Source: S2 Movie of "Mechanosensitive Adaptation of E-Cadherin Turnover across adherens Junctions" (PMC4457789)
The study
The authors use cultured MDCK epithelial cells to study how fast the adhesion protein E-cadherin is renewed at contacts between neighbouring cells. They measure this by photobleaching and recovery (FRAP), in unperturbed layers and after local mechanical or biochemical perturbation.

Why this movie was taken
It is part of the description of how junctions behave over time and accompanies a figure in which individual junctions were tracked over shorter periods. The cells stably express E-cadherin-GFP (green), which marks cell-cell contacts. No perturbation or drug is mentioned for this movie. It is a single panel, 20 frames, one image per hour over about 20 h. No clock or scale bar is visible in the first and last frames, and the caption gives no pixel size. The microscope and objective for this movie are not stated, nor is the cause of differences in GFP brightness between cells.

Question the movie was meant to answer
How, if at all, do the positions of cell-cell junctions change over many hours, and how do movements in different parts of the layer compare?

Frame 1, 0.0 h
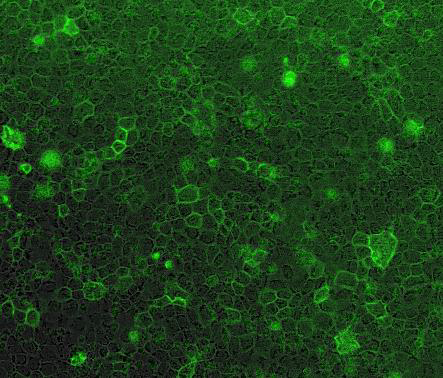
The MDCK cells form a closed epithelial sheet, each cell bound to its neighbours by E-cadherin, whose extracellular domains pair across the contact while catenins link its tail to cortical actomyosin. In epithelia generally, cadherin at these junctions is continually renewed by endocytosis, delivery and diffusion, so a contact can persist while its molecules are replaced. The junction itself can also move, because cells pull on one another and crawl on their substrate. Hourly imaging of E-cadherin-GFP tests that slower, cell-scale motion: whether contacts stay put, jitter locally, or are carried along together, and whether distant regions move alike.

At the start the layer is confluent, with E-cadherin-GFP outlining a nearly continuous mesh of polygonal cells and no free edge that would invite directed migration. Cells differ in size and strongly in GFP level; a few bright polygons, such as the pair of small neighbours and some much larger cells, stand out among dim ones, probably through uneven transgene expression, and can serve as natural landmarks. Several bright, rounded, blurred bodies lack junctional outlines and probably lie above the sheet as extruded or dying cells, so their movement need not report junction movement. One frame cannot show whether the sheet is moving.

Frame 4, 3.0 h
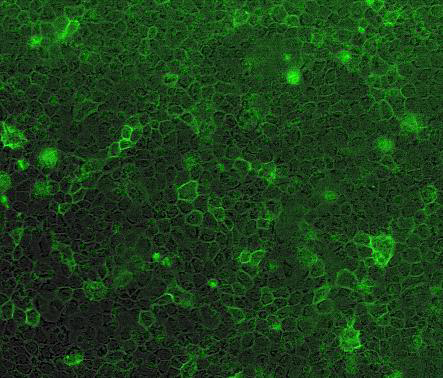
The sheet remodels locally while neighbours stay attached. The bright pair keeps its shared contact through all three hours, but the pair and the adjoining cell below it shift by about a third to half a cell width toward the centre of the layer, in the same direction. Elsewhere the large polygon in the middle, the big bright cell on the far side and the pair near the lower left edge move much less, so distant regions are not being carried along equally; stage drift alone would shift them all alike.

Cells also change shape: one faint polygon near the bright pair stretches obliquely, and the large bright cell narrows slightly. Probably, uneven actomyosin tension and basal crawling pull connected cells together, with cadherin turnover letting contacts lengthen or shorten without detaching; E-cadherin-GFP does not show those forces.

One compact rounded body disappears low in the field and another appears elsewhere, consistent with loosely attached cells or debris, so I judge motion from the outlined cells instead.

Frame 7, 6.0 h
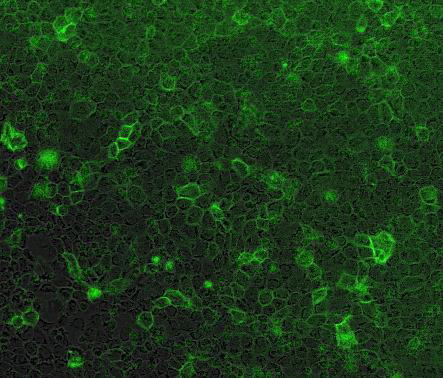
The junctions mostly change shape in place rather than travel. The bright pair's drift toward the layer's centre has nearly stopped, and the pair keeps its shared contact, so the earlier shift was a transient local movement, not steady flow. The large central polygon barely moves, but it becomes squarer by 4 h and shallower by 6 h as its side contacts shorten. Probably, shifting cortical tension redistributes contact length while cadherin turnover keeps the cells attached.

Two cells compact abruptly. Near the lower left, between 4 and 5 h, a broad, ragged E-cadherin-GFP cell gives way to a compact bright body, still there at 6 h, while its neighbour narrows into a strip pointing toward it. Just beyond the central polygon, the upper of two touching cells collapses between 5 and 6 h from an open outline into a small bright cap on its partner. Both are probably rounding up or starting to be extruded; mitotic rounding is also possible, though no division is seen here. The mesh around them stays closed. Two blurred bodies vanish from the opposite side between 3 and 4 h without visible gaps, supporting their position above the sheet.

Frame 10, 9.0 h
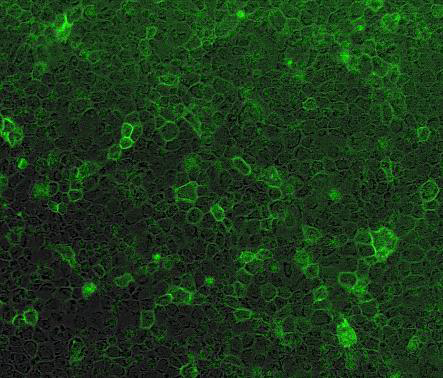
The junctions keep fluctuating in place, and some shape changes reverse. The large central polygon, shallow at 6 h, is tall and squarish again by 8–9 h with little net travel, so its side contacts lengthen after having shortened. The bright pair keeps its shared contact and position while its lower cell becomes more compact, and the large bright cell on the far side also stays put.

The strongest deformation is in the row at the lower-left edge. The cell beside the bright end cell, a small ring at 6 h, shrinks to a compact bright spot by 8 h and opens again into an arch at 9 h, always touching its neighbour. Probably the two bright cells squeezed it and then gave way, so contacts can nearly close and recover within hours. The cap beside the central polygon instead merges with its partner into one bright outline, so that cell does not reopen here.

The strip-like cell broadens into a wedge as its end nearest the compact body retracts, which weakens my suggestion that it was being drawn along. The compact body persists about four hours after it appeared, long for ordinary mitotic rounding and favouring a rounded or extruded cell. A large blurred body vanishes between 8 and 9 h without leaving an obvious hole, again suggesting that it lay above the sheet.

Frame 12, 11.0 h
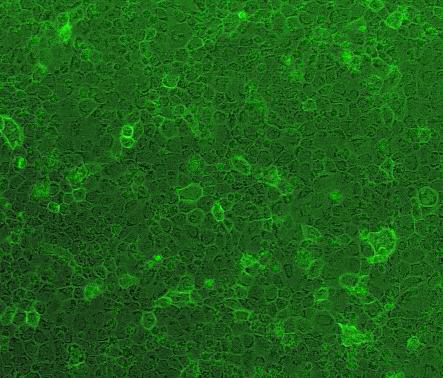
The sheet keeps exchanging contact length locally without shared flow. The bright pair holds its position and shared contact while both cells round up, and the large bright cell on the far side also stays put, though its inward-facing border becomes more concave. The central polygon turns wider and shallower again, so its side contacts have now shortened, lengthened and shortened over several hours, which fits fluctuating cortical tension better than steady remodelling. The squeezed row at the lower-left edge recovers too: by 10–11 h its bright cells again stand apart, with an open cell and upright contacts between them.

The largest change is in the bright cell low on the far side: upright at 9 h, it broadens at its upper end by 10 h and spreads sideways by 11 h, its lower end retracting. It probably shifts its attachments or is stretched by neighbours. A cell near the far edge flattens, then becomes round; mitotic rounding is possible, but no division is seen.

The compact lower-left body looks broader and less dense, weakening my preference for extrusion. The field-wide rise in haze at 11 h looks like an imaging change, not added E-cadherin.

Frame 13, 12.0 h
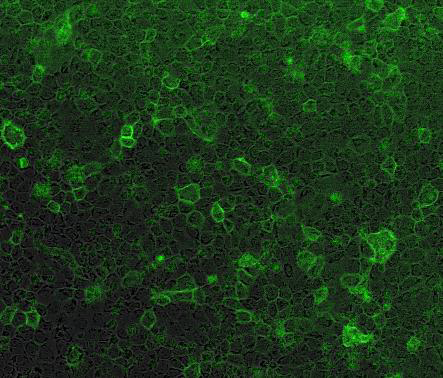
The junctions again change shape without travelling together. The bright pair stays in place and keeps its shared contact, but both cells lose their rounded outlines, the upper becoming squarer and the lower flatter. The central polygon becomes taller and more angular as its side contacts lengthen again, another reversal with almost no net movement. This favours fluctuating tension around attached cells over one-way rearrangement, though sharper contrast as the haze clears may exaggerate the corners.

The compact lower-left body has lost its dense core and is now a flat, ragged patch, much like the cell that stood there before 5 h. The same cell probably rounded up for about six hours and respread, which argues against completed extrusion, although a dying cell breaking up could look similar.

The bright cell low on the far side pulls in the pointed upper corner it had at 11 h and becomes more compact, so its spreading was partly transient. The large bright cell above it barely moves. The round cell near the far edge is now angular, still with no clear pair of daughters, which weakens the mitotic explanation. The haze falls across the whole field within an hour, supporting an imaging cause rather than E-cadherin turnover.

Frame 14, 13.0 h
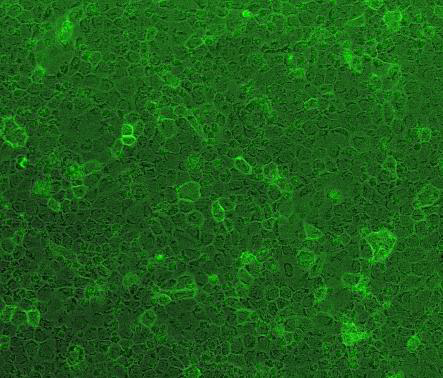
The sheet still deforms cell by cell, with no shared flow. A small E-cadherin-GFP cell between the central polygon and the large bright far-side cell already had one drawn-out corner; now its rounded base pulls straight, so the outline becomes a sharper triangle while its position barely changes. Probably tension rises along the base, or a neighbour keeps pulling on that corner; E-cadherin-GFP cannot separate these. Just below it, the brighter of two touching cells stays rounded and its companion looks narrower, as if contact length is being redistributed between them, although the companion is faint.

The bright cell low on the far side changes from a lobed shape to a wedge, so its edges keep remodelling after the earlier spreading and retraction. The bright pair keeps its shared contact, and the central polygon and large far-side cell hold position, so these contacts outlast the shape changes around them.

The haze returns across the whole field, again more like an imaging change than added E-cadherin, and it makes dim borders harder to judge.

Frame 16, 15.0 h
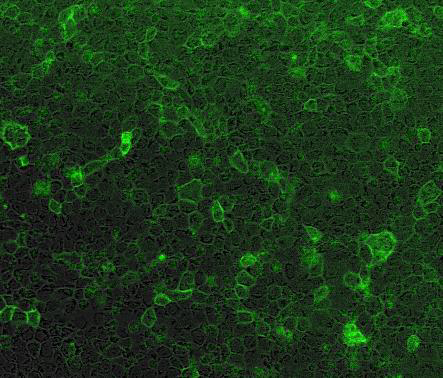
The bright pair, stable for hours, is suddenly deformed between 14 and 15 h, while much of the layer stays in place. Its upper cell starts to collapse: the outer border drops by more than half a cell width, the cell narrows, and its open interior fills with E-cadherin-GFP. The lower cell turns from a flattened to an upright shape, still attached. The filling is not the haze, which falls in this frame. Probably the upper cell is contracting or being extruded, so its membranes fold over one another; strong tilting of its walls could look similar.

At the same hour two faint cells, separate at 14 h, reach toward each other and meet end to end, one touching the lower cell and the other the blurred bright body nearby. They now form a thin strip. Tension along this row may squeeze the pair, or the row may stretch because the pair contracts; the hourly frames cannot show which came first. In other work, neighbours of a dying MDCK-type epithelial cell both crawl under it and pull on it with actomyosin [PMC7810754].

The central polygon becomes skewed and the large far-side cell more rounded, both with little travel. The bright cell below it extends an upper point by 14 h, then pulls it in. Quiet junctions can therefore still remodel abruptly, and only locally.

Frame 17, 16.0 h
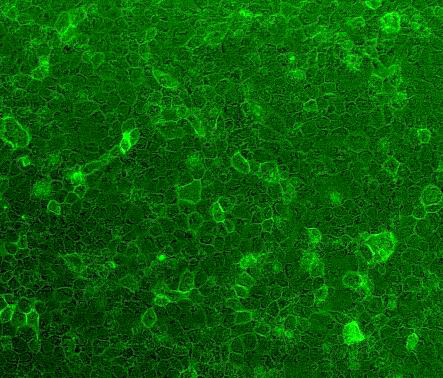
The upper cell of the bright pair keeps collapsing. By 16 h it is narrower and evenly bright, with no open interior, while the lower cell still shows a clear oval outline beneath it. The leaning outline next to it belongs to the dimmer cell that has flanked the pair since the start, now brighter along its edge. This favours contraction or early extrusion of the upper cell over a passing squeeze. The strip persists, and the short cell touching the pair now has its own outline, supporting two stretched cells end to end.

The quiet lower-left group also remodels abruptly. One bright E-cadherin-GFP cell at the end of the row, closed and rounded at 15 h, draws its lower side into a thin tail nearly a cell length long, reaching a faint ringed cell, yet its upright contact with the next cell stays in place. A neighbour or basal attachment probably pulls that corner while the cadherin-bound contact holds, although active protrusion would look similar.

The left-edge cell lengthens obliquely, while the upright polygon near the opposite edge rounds up. The central polygon and large far-side cell barely travel, so these deformations are not shared drift. The field-wide rise in haze again says nothing about E-cadherin level.

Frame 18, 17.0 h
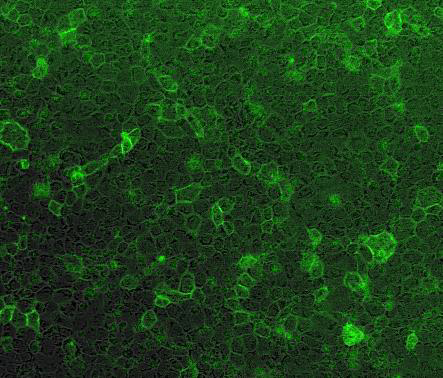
The upper cell of the bright pair has shrunk to a compact bright knob on the end of the lower cell, with no interior and no straight contact line left between the two. The dimmer flanking cell now reaches alongside the lower cell up to the knob, and no gap opens. Probably the upper cell is being extruded or is dying while its neighbours close around it; without depth or a death marker, E-cadherin-GFP cannot say which. The strip still reaches the blurred body and narrows where its two cells meet.

The tail on the end cell of the lower-left row has largely retracted within an hour, leaving a short tapered corner, while its upright contact with the next cell stays put. Probably an attachment or neighbour's pull eased and cortical tension drew the corner back; a retracted protrusion would look the same.

The central polygon shears into a wedge as one upper corner is drawn out and the side contact beneath it shortens. Below the small triangular cell, the brighter of the two touching cells narrows as its companion's outline becomes clear, although falling haze also helps reveal dim borders. The large far-side cell barely moves, so corners are again pulled and released locally, without shared flow.

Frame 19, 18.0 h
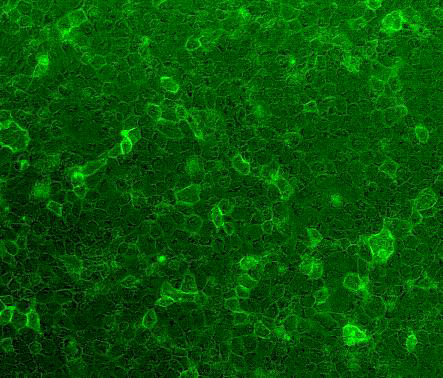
The sheet keeps pulling and releasing corners cell by cell, and now the large far-side cell, which had barely changed place for hours, deforms too. Its broad upper border is drawn into a peak toward a faint neighbour and its outer flank pulls in, while its concave inward-facing border stays put. Probably tension along contacts meeting at that peak pulls the corner out; active spreading could look similar.

The central polygon does the opposite: its drawn-out corner retracts and the shortened side contact lengthens again, so the shear at 17 h was transient. In the group below it, the upright cell narrows at its top as its neighbour rises into a triangle, suggesting linked changes in shape. The end cell of the lower-left row draws its lower corner out again, now at a new angle and with a bright tip, so that corner is pulled or extended repeatedly.

The collapsed upper cell of the bright pair stays a compact knob, three hours after it began to shrink, while the lower cell rounds beneath it. That duration fits extrusion or death better than a brief squeeze. The two cells of the stretched row are now distinctly outlined. The haze again rises across the field, so brightness says little about E-cadherin.

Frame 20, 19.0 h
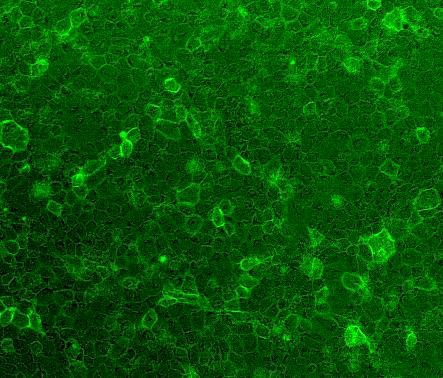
The stretched cells beside the bright pair relax. The short cell rounds up against the pair, the longer one shortens and broadens, and the signal between them weakens where they met end to end, probably because tension along the row has eased. The pair's collapsed upper cell is now a small round knob, about half its former width, where the lower cell meets the flanking neighbour. The mesh stays closed around it, as expected if neighbours seal beneath a cell leaving the sheet, but completed extrusion is not shown. The body at the row's far end now partly shows an angular outline, so it may sit in the sheet, or over a cell, rather than simply floating above.

Below the centre, the upright triangular cell shortens while borders beside it draw out sideways into thin parallel lines, with another straight line beyond. Neighbours or basal attachments probably pull these out, though protrusion would look similar. The end cell of the lower-left row and the bright cell low on the far side both extend a tail, while the large cell above the latter keeps its peak.

The central polygon barely moves. Across 19 h, many junctions stay near their starting places while others shift, deform or collapse locally, without sheet-wide flow.

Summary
The MDCK sheet is held together by E-cadherin, which pairs between neighbours and links through catenins to contractile actomyosin. In other work, cadherin at such contacts is continually replaced, so a contact can outlast its molecules and change length without opening.

The sheet stayed closed for 19 h, with no sheet-wide flow. From 0 to 3 h the bright pair and its neighbour shifted up to half a cell width, then nearly stopped by 6 h, while the central polygon and large far-side cell travelled less. Between 6 and 13 h, contacts mainly changed length in place; the central polygon repeatedly flattened and heightened, and a row at the lower-left edge was squeezed by 8 h and recovered by 10–11 h.

Some changes did not reverse. One of two touching cells beside the central polygon collapsed to a bright cap at 6 h, and the upper cell of the bright pair shrank from 15 h to a compact knob at 19 h, probably being extruded or dying. Beside it, two stretched cells met at 15 h and partly relaxed by 19 h. A lower-left cell grew a tail at 16 h, largely withdrew it by 17 h and extended it again by 18–19 h; the large far-side cell peaked at 18 h. Fluctuating tension and basal crawling probably drove this; neither was measured.

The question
Junctions jitter and deform locally, but the layer as a whole hardly moves. Once whole-frame drift is removed, a typical small patch moves under a tenth of a cell diameter per hour, and only the most mobile twentieth moves about a quarter of a diameter. When the field is divided into nine regions, each region's average hourly movements sum to less than about a fifth of a cell diameter over 19 h. Neighbouring patches move partly together, but the correlation is gone by about four to five cell diameters, so distant regions move independently. Other confluent monolayers can show correlations over ten or more cell sizes [PMC7075903]. Individual landmarks still differ: the bright pair shifted about half a cell and the bright cell low on the far side made a modest net shift, while the large far-side cell ended almost where it began.

Absolute speeds remain unknown because there is no scale. Hourly sampling misses faster motion: in MCF7 monolayers, junctions oscillate within minutes on top of slower drift [PMC3142163]. Dim borders also fade under varying haze.

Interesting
1. The central polygon's side contacts shorten and lengthen repeatedly with little net travel. This could mean junction tension fluctuates around a stable anchorage. The reversals are fairly certain, the cause is not. Test with minute-scale imaging of myosin and E-cadherin, laser ablation of the contact, and myosin inhibition.

2. The upper cell of the bright pair collapses to a knob between 15 and 19 h, as two neighbouring cells stretch end to end toward the pair. The collapse and the stretching are clear; extrusion or death, and which event pulled on which, are uncertain. Test with caspase and membrane reporters in z-stacks every few minutes, and by cutting the row.

3. A ragged lower-left cell becomes compact at 5 h, flattens into a ragged patch by 12 h, then fades to a faint remnant by 17 h. It may have rounded and respread, or been slowly lost; its identity and fate are uncertain. Test with nuclear and caspase reporters in z-stacks.

